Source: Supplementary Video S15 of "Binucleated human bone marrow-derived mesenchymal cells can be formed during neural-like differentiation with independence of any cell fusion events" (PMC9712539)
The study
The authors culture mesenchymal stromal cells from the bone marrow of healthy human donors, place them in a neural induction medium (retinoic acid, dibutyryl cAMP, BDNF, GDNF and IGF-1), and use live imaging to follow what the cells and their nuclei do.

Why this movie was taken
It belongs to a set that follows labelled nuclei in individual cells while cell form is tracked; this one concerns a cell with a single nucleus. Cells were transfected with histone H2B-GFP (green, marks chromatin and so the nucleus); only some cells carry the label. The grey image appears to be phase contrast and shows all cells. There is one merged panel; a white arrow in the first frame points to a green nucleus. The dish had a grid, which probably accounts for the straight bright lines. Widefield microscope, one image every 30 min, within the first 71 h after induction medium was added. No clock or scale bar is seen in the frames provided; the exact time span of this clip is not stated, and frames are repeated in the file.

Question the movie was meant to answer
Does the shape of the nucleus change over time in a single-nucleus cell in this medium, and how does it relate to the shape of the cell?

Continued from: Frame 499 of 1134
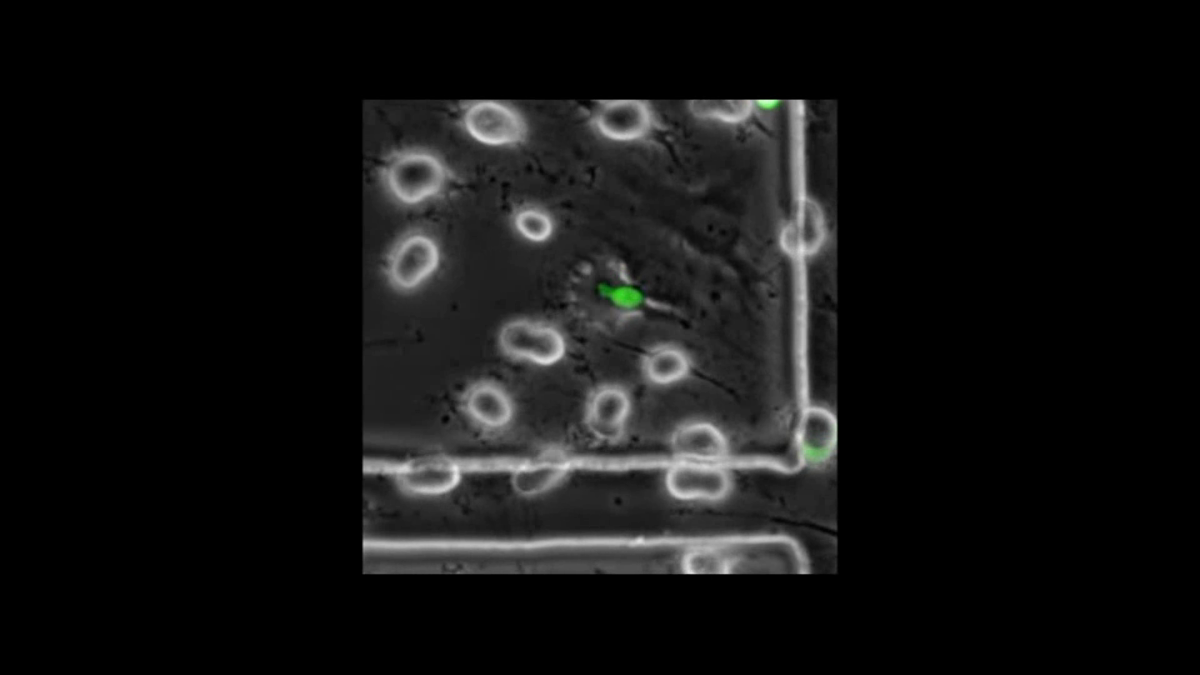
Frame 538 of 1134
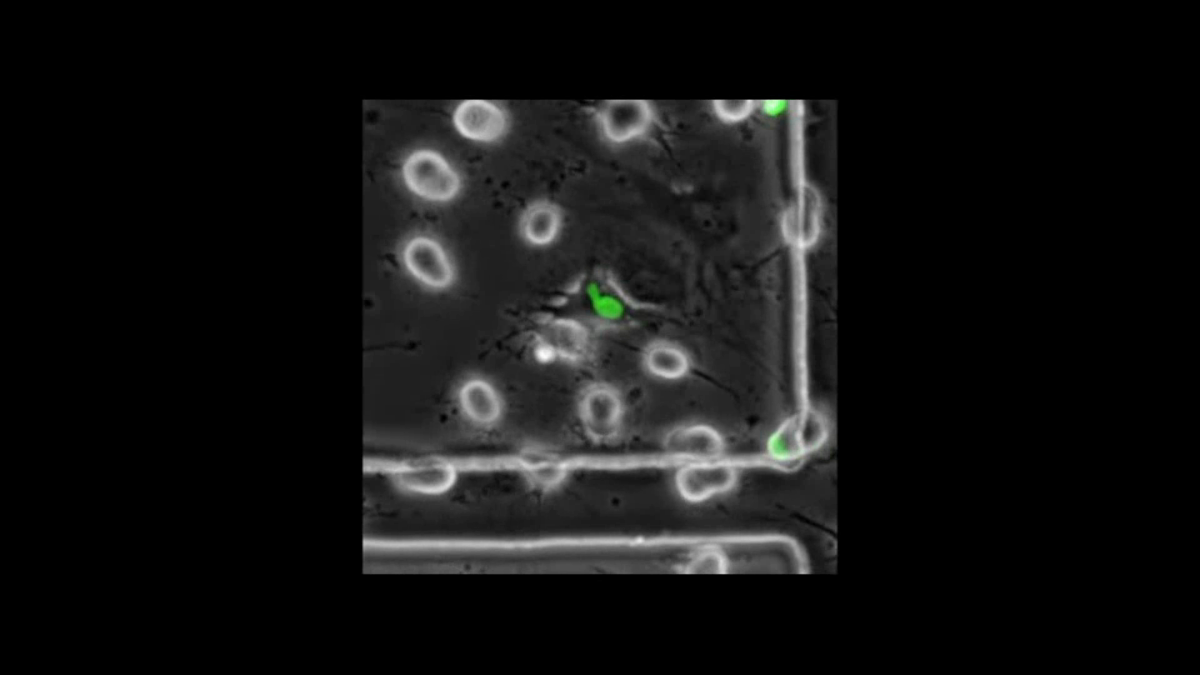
The arrowed cell stays spread while its nucleus remains club-shaped, so the lobed form outlasts rounding. The nucleus gradually turns, and near the end its narrow tail becomes more distinct and points toward an angular cell edge. In this flat cell, new adhesions and cytoskeletal tension probably act on the nucleus, but have not restored its smooth oval form. Its chromatin remains continuous and uncondensed.

The nearby waisted cell quickly resolves into a larger body and a much smaller sphere; the larger body then abruptly loses its halo and becomes flat and granular. Respreading after shedding cytoplasm is possible, but so are death and collapse; such unequal products do not suggest ordinary division. Over a flat cell, a pale, bleb-like balloon swells and vanishes, perhaps membrane damage, though that cell's nucleoli remain visible.

A rounded cell farther away pushes out a pale bulge and retracts it, consistent with a contractile cortex. The grid-corner cell extends across the corner with its nucleus in the bulge, repeating the nucleus-in-protrusion pattern.

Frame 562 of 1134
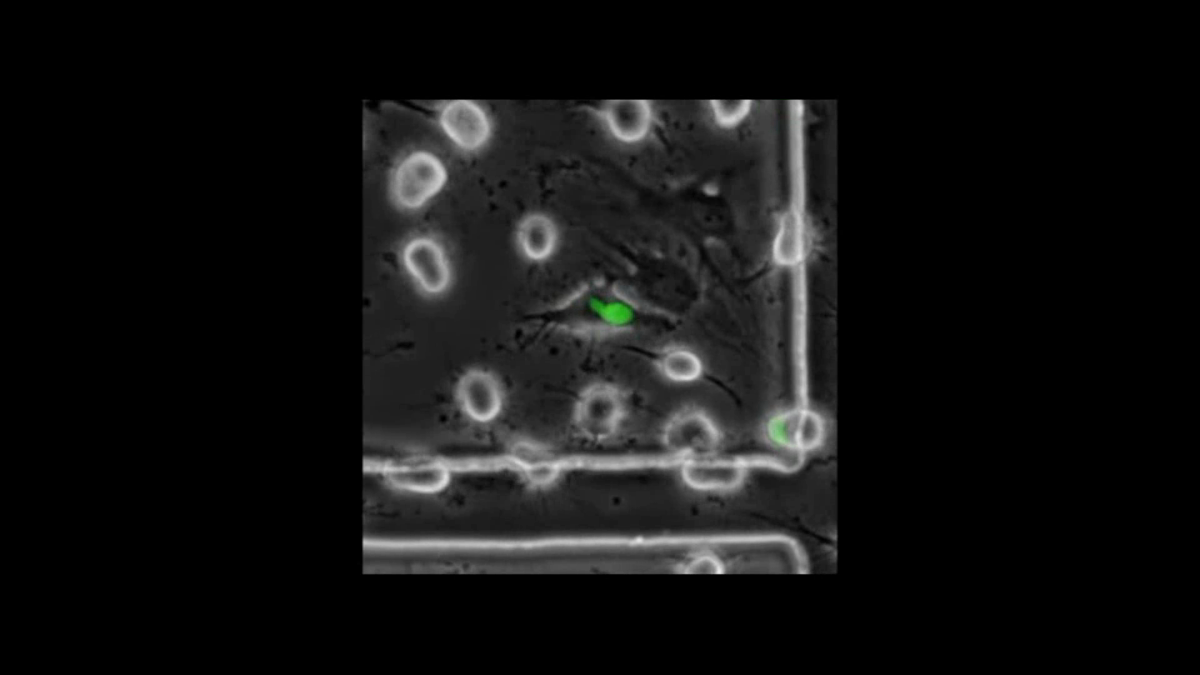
The arrowed cell is rebuilding a bipolar, spread shape, and its nucleus begins to align with the cell's axis again. Tapered ends extend on both sides as the body flattens and narrows, while the nucleus turns gradually toward the line joining them and its tail shortens and thickens late on. Renewed adhesions and actomyosin tension probably turn the nucleus through its cytoskeletal links and let the tail merge back. However, the waist persists, so nuclear shape still recovers more slowly than cell shape. The chromatin remains uncondensed.

The granular neighbour and its small sphere vanish abruptly together, leaving little behind. Detachment after death now seems likelier than respreading, although extreme flattening is not excluded.

Beside the arrowed cell, a flat cell's body and nuclear region become clearer. A small neighbour rounds, then stretches between two thin processes, while the cell below develops a spiky fringe, perhaps early respreading. In the grid-corner cell, the bulge partly retracts but the H2B-labelled nucleus stays at its margin.

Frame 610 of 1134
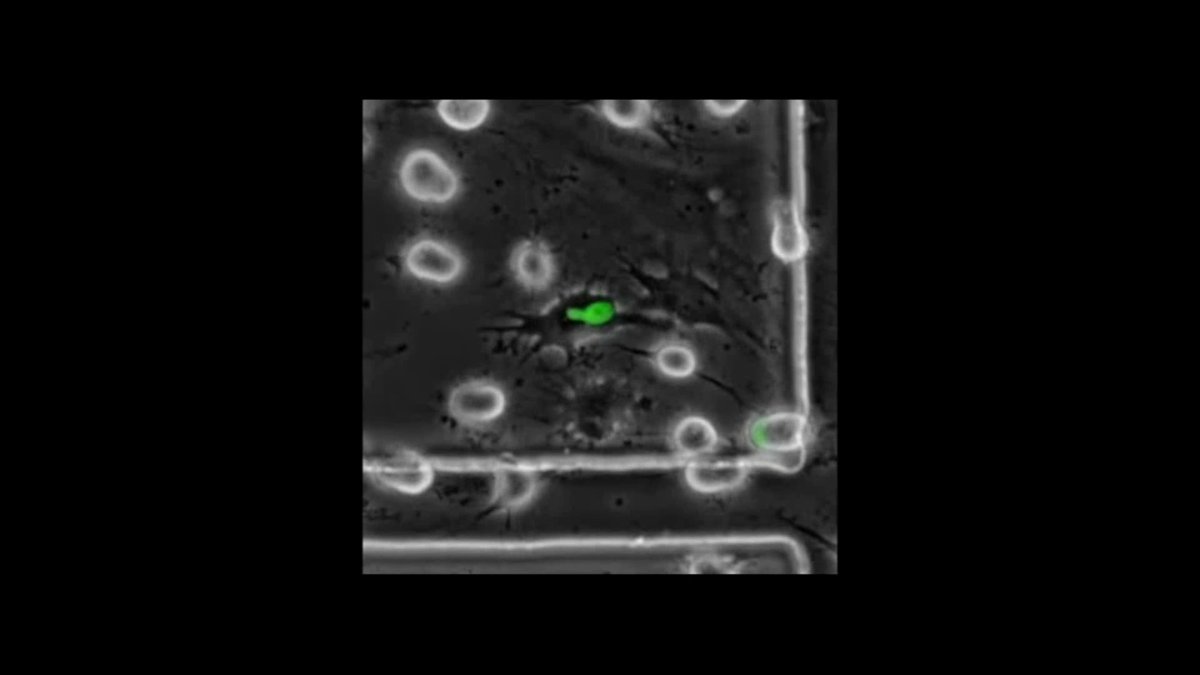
The arrowed cell is stretching into a longer bipolar form, and its nucleus now lies almost along the cell's axis without regaining its oval shape. Dark, branched processes lengthen at both ends while the nucleus turns, mostly midway through the interval. Renewed adhesions and actomyosin tension probably pull it into line, but its neck and tail become more distinct again, so the late shortening I read as the tail merging back was temporary. Tension may be drawing out a lobe that formed earlier; chromatin stays uncondensed.

The spiky-fringed cell below supports respreading: its halo breaks into beads, then it flattens around a dark centre, gradually and in all directions rather than as a spindle. Another round cell beside the arrowed one grows a similar fringe late, while a fringed cell near the grid line instead becomes smoothly round, so the change runs both ways.

The grid-corner cell shifts inward with its nucleus at the leading margin. Two out-of-focus round bodies appear briefly, probably floating detached cells.

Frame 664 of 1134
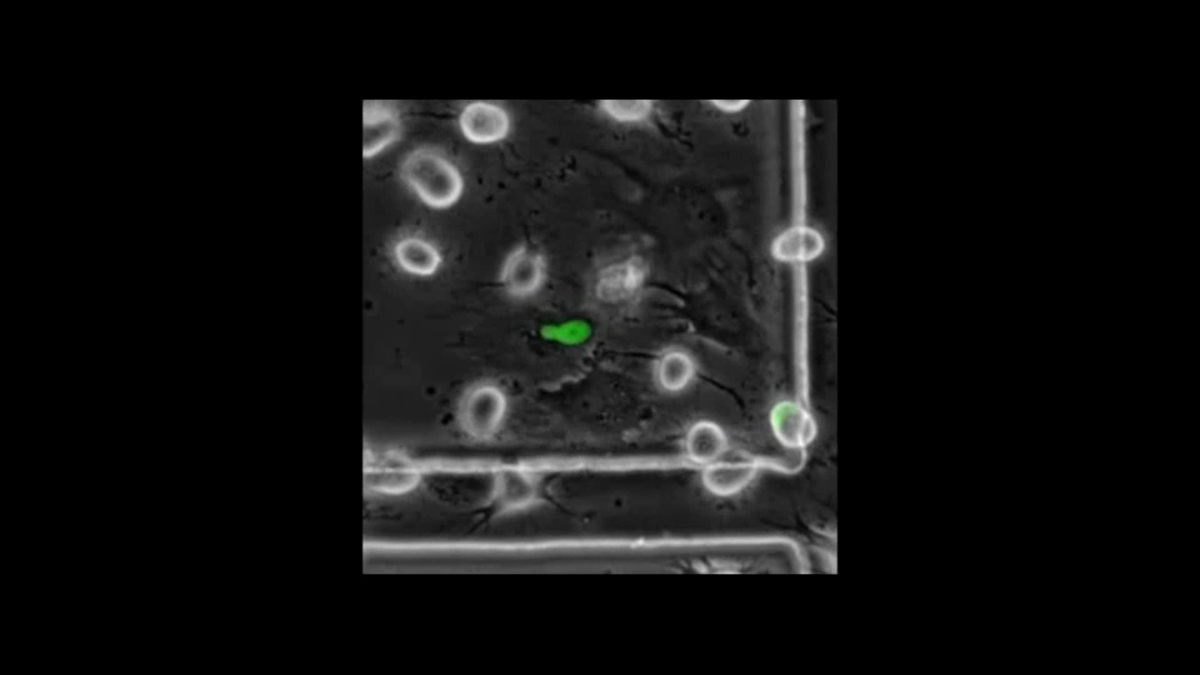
The arrowed cell passes through its bipolar form and flattens so far that its edges nearly disappear. Its dark processes fade by the middle of the interval without a rounding halo, suggesting adhesion-driven thinning, although process retraction could contribute. The nucleus briefly tilts, then levels again and moves gradually along the old axis, tail first. It remains a club, but the tail becomes broader late on and a dark nucleolus shows in the broad lobe, as would fit a nucleus pressed flat. Spreading alone has therefore not restored the oval; a stiff lamina or persisting cytoskeletal constraint might hold the waist.

The radially spreading cell below thins until its nucleus and nucleoli show, then displays a ruffled margin facing the arrowed cell, probably actin-driven. A cell below the grid line grows branched processes as its halo weakens. In contrast, the grid-corner cell abruptly shortens and rounds, keeping its nucleus at the margin. A pale granular body finally appears over the flat neighbour; a bleb, a floating cell and local retraction all remain possible.

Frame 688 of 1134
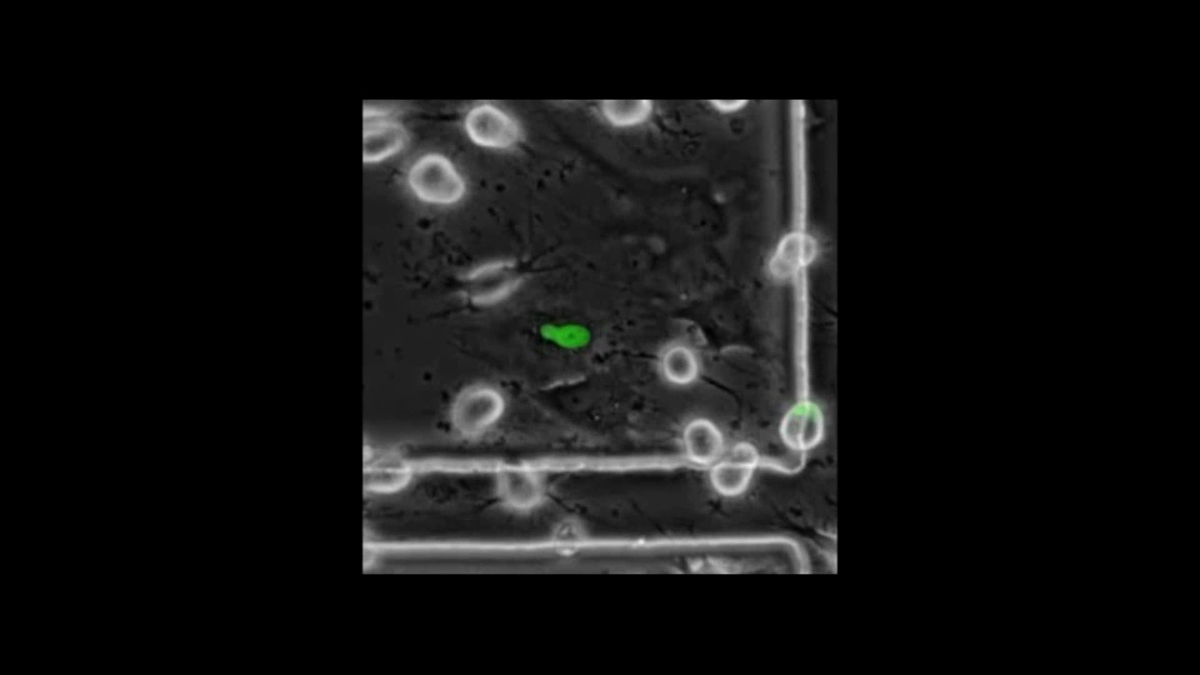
The arrowed cell remains so flat that its edges are hard to follow, while its nucleus keeps its waist and club shape, tilting only slightly. With the cell spread and little visible reshaping, the tail looks more like a persistent nuclear deformation than a product of current rounding; stiff lamina or lasting cytoskeletal constraint remain guesses.

Its round, fringed neighbour now respreads as a spindle. Two processes thicken first at opposite sides, then the body turns and lengthens between them, its halo opening at both ends as a branched process extends. New adhesions there probably let actomyosin tension pull the body out along one axis, unlike the radial spreading seen below.

The small oval cell farther out disappears abruptly at the end, leaving dark specks, so detachment seems likelier than flattening. The pale body over the flat neighbour vanishes quickly, leaving that cell attached. Below the grid line, the branched cell's body becomes slightly more compact, but its branched processes stay attached on both sides, so it has not rounded up. In the grid-corner cell, the nucleus travels along the margin as the body becomes rounder.

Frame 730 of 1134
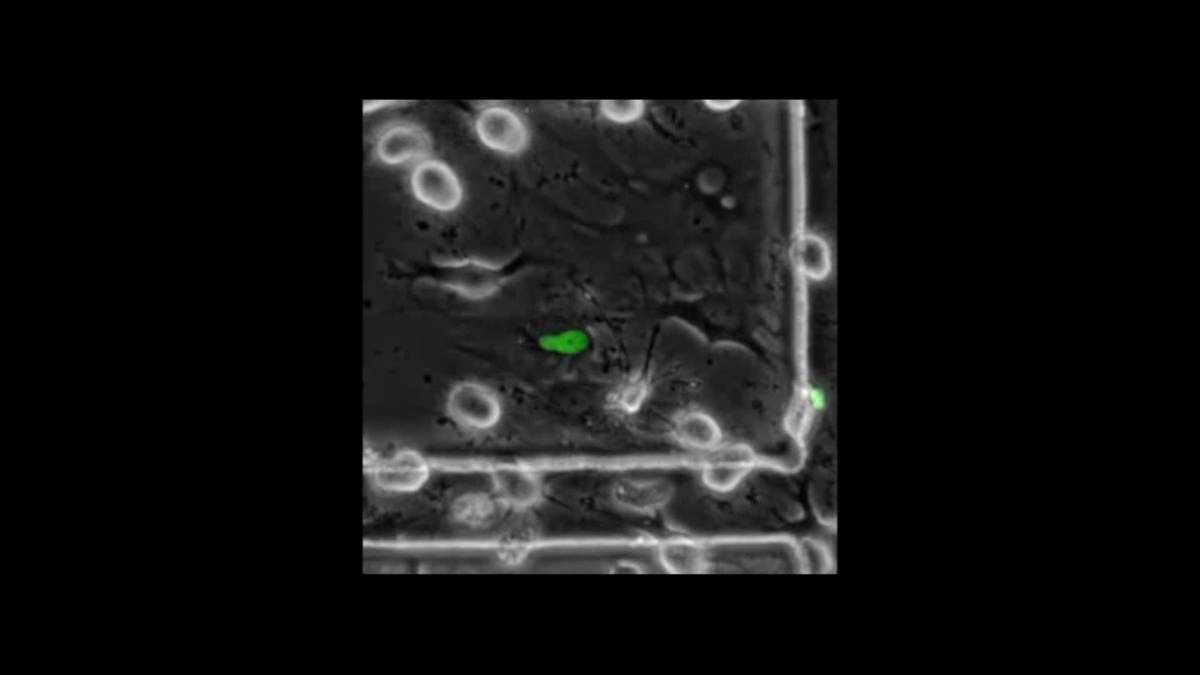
The arrowed cell stays thinly spread while its nucleus slowly relaxes: the tail levels and broadens and the waist becomes shallower by the end, although the oval is not restored. Flattening in a spread cell may be smoothing the neck, but the tail has broadened and narrowed before, so this may not last. The chromatin remains uncondensed.

Beside it, a round cell that had been quiet between two long processes abruptly gives way to a cluster of blebs, then to a small body with radiating thin fibres. A flat cell's edge sharpens nearby at the same time, exposing smooth substrate, so adhesion or tension probably failed locally. Blebbing suggests strong cortical contraction; death is possible, but fibres still anchor the body.

The spindle neighbour keeps lengthening and flattening, supporting respreading. The grid-corner cell crosses the line, stretching into a rod with its nucleus at the advancing tip, then shortens, leaving compact H2B signal at its outer side. That probably marks a nucleus in a thin protrusion, but condensation or extrusion cannot be excluded.

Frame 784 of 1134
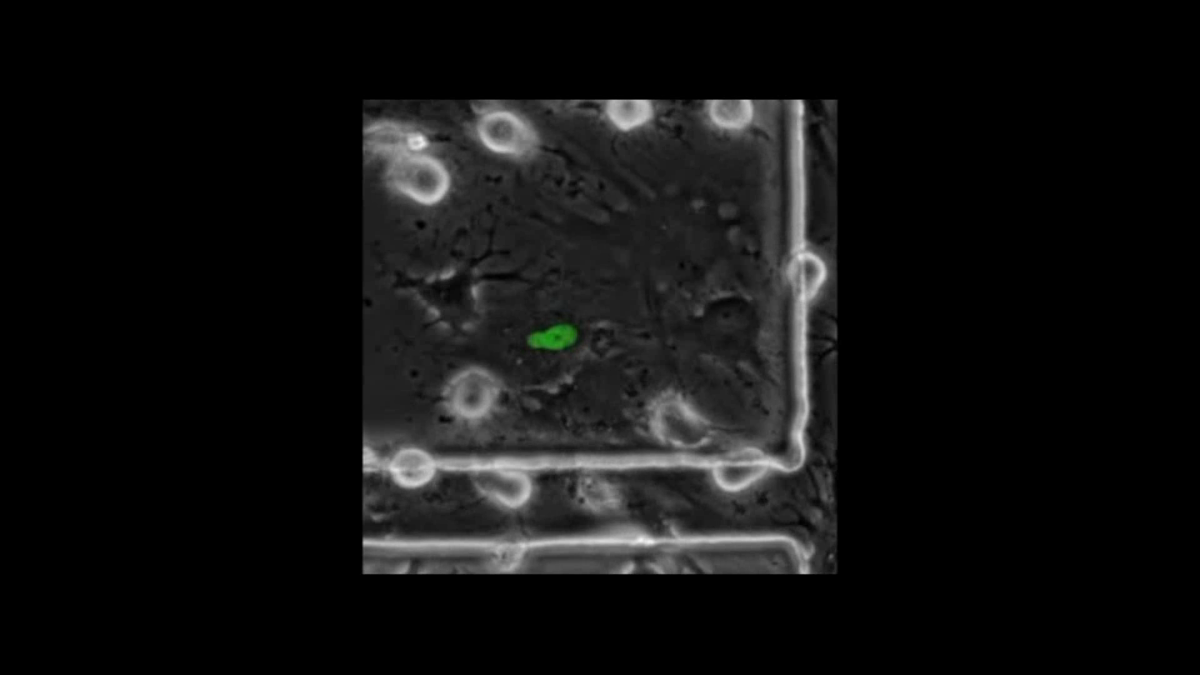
The arrowed cell remains thinly spread and its nucleus keeps a softened club shape, tilting and drifting slightly tail first. Its narrow end stays about three fifths as wide as the broad lobe, so the recent smoothing is held but goes no further, and the waist can still be seen. Slow, incomplete recovery in a steadily flat cell fits a lasting deformation that gives way gradually. Ruffles persist along the flat-cell margin beside it, probably reflecting actin activity at that edge.

The blebbing cell pulls into a bright teardrop hanging from one dark fibre, then abruptly vanishes. Death or failed adhesion followed by detachment now seems likelier than recovery. The grid-corner cell and its H2B signal also disappear together early on; detachment is probable, but departure from view is possible, and its nuclear fate stays unresolved.

Survivors differ. The spindle neighbour first shortens, then its halo breaks up and it flattens into a dark, star-shaped body with branched processes, so respreading need not stay bipolar. Two round cells become fringed, one opening its halo late, consistent with renewed spreading. In the far pair, one cell turns granular and flat, which could be spreading or collapse.

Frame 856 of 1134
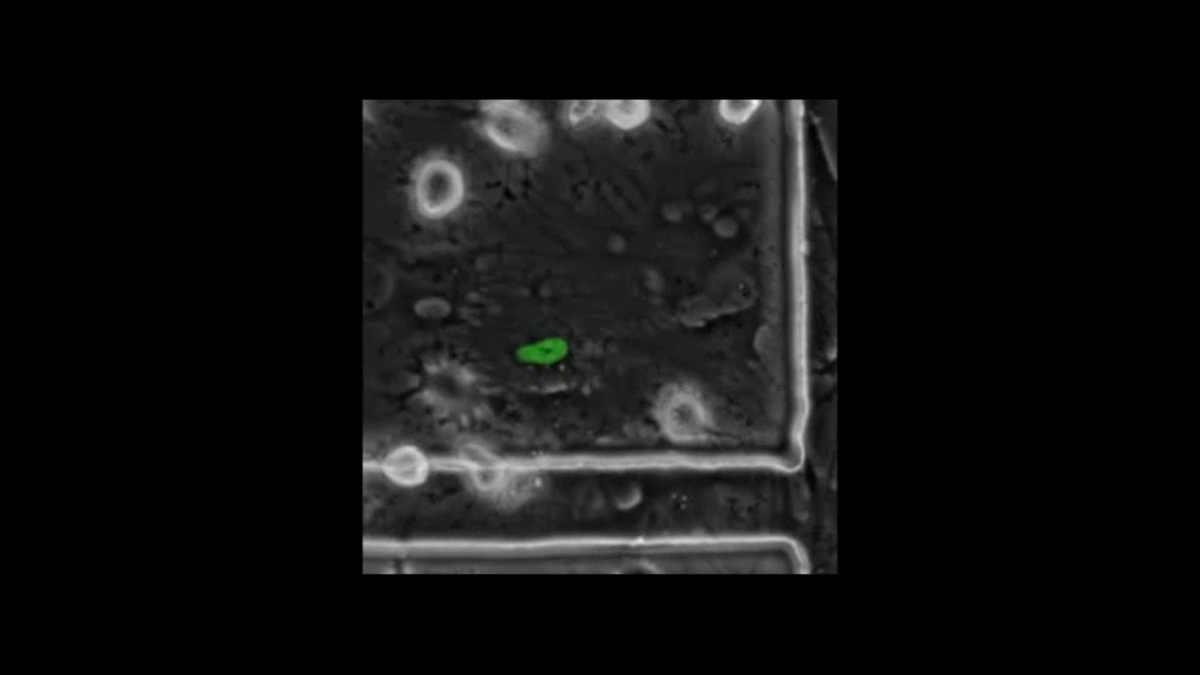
The arrowed cell stays attached and thin while its nucleus slowly fills out toward an oval. Its narrow end widens from about three fifths to about seven tenths of the broad lobe's width and holds that gain, although a shallow waist remains. The nucleus drifts a little further tail first, its nucleolus visible in uncondensed chromatin. Flattening in the spread cell probably lets the tail merge back gradually.

Around it, cells either spread or fail. The star-shaped neighbour quickly loses its dark processes, leaving faint edges farther out that fade gradually, consistent with extreme thinning. The fringed cell below opens its halo and spreads radially, with spiky margins. By contrast, two cells on the grid lines burst into blebs, shrink to bright remnants and disappear, so here blebbing precedes loss, probably by death and detachment. The granular cell of the far pair also vanishes, favouring collapse over spreading.

Between the grid lines, a smooth, thin-edged sheet swells over several frames, then collapses abruptly to a crescent; pressure-driven blebbing or a retracting lamella could explain it. The round cell whose halo had opened closes up again, so that was not sustained respreading.

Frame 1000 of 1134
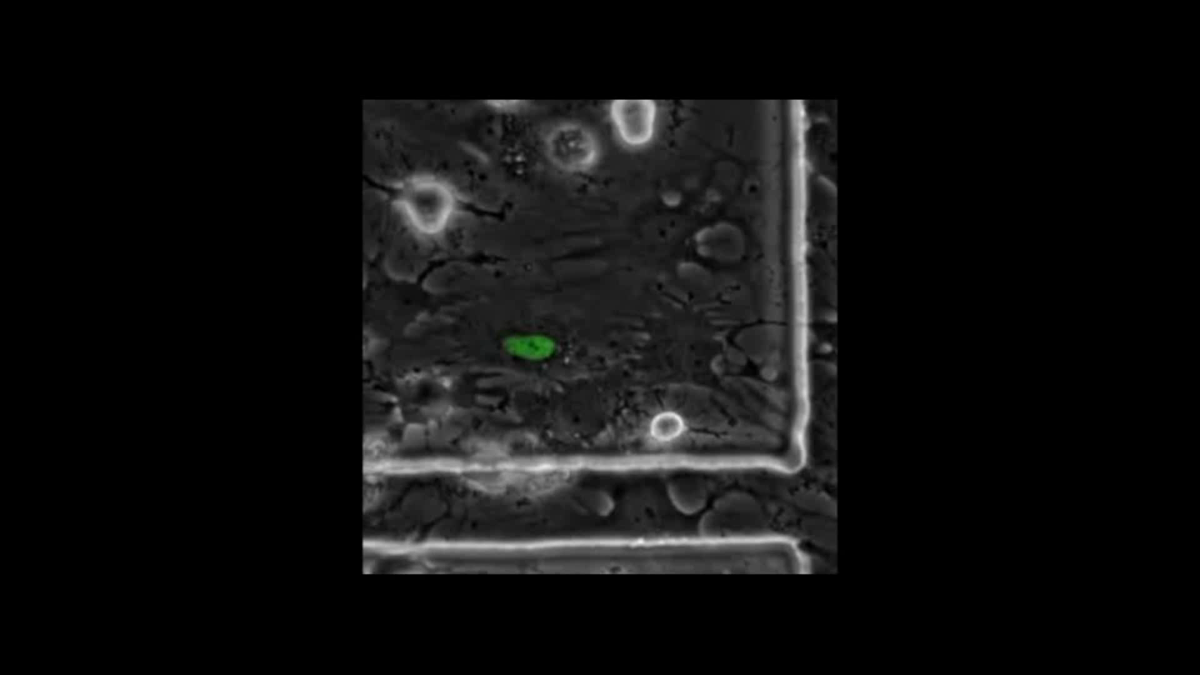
The arrowed cell's nucleus comes close to its original elongated oval, though one end still tapers. Its tail narrows briefly early on, then recovers, and no deep neck returns, so the gradual smoothing continues in the spread cell. Flattening under renewed tension may have pressed the lobes into one smoother outline; tilting could add to this. The nucleus first drifts tail first, then partly returns, so forces still shift it within the cell, whose edges remain hard to follow. The chromatin is uncondensed. A pale round body with a fleck of H2B signal lies just beyond the tail in a single image, then is gone. It is probably floating remains of another labelled cell, since the nucleus soon regains its full outline and there is no lasting fragment.

Between it and the grid, a thin cell abruptly becomes a dark star with radiating processes, then thins again, so even spread cells can contract and relax. A long-rounded cell turns, then shows branched processes at opposite sides, probably early bipolar respreading. The fringed cell below loses its radial symmetry as its processes change.

Failure continues: one grid-line cell becomes granular and is lost. Another opens its halo into a granular sheet, and the cell whose halo opened and closed shrinks to a small bright sphere; the fate of both is unclear.

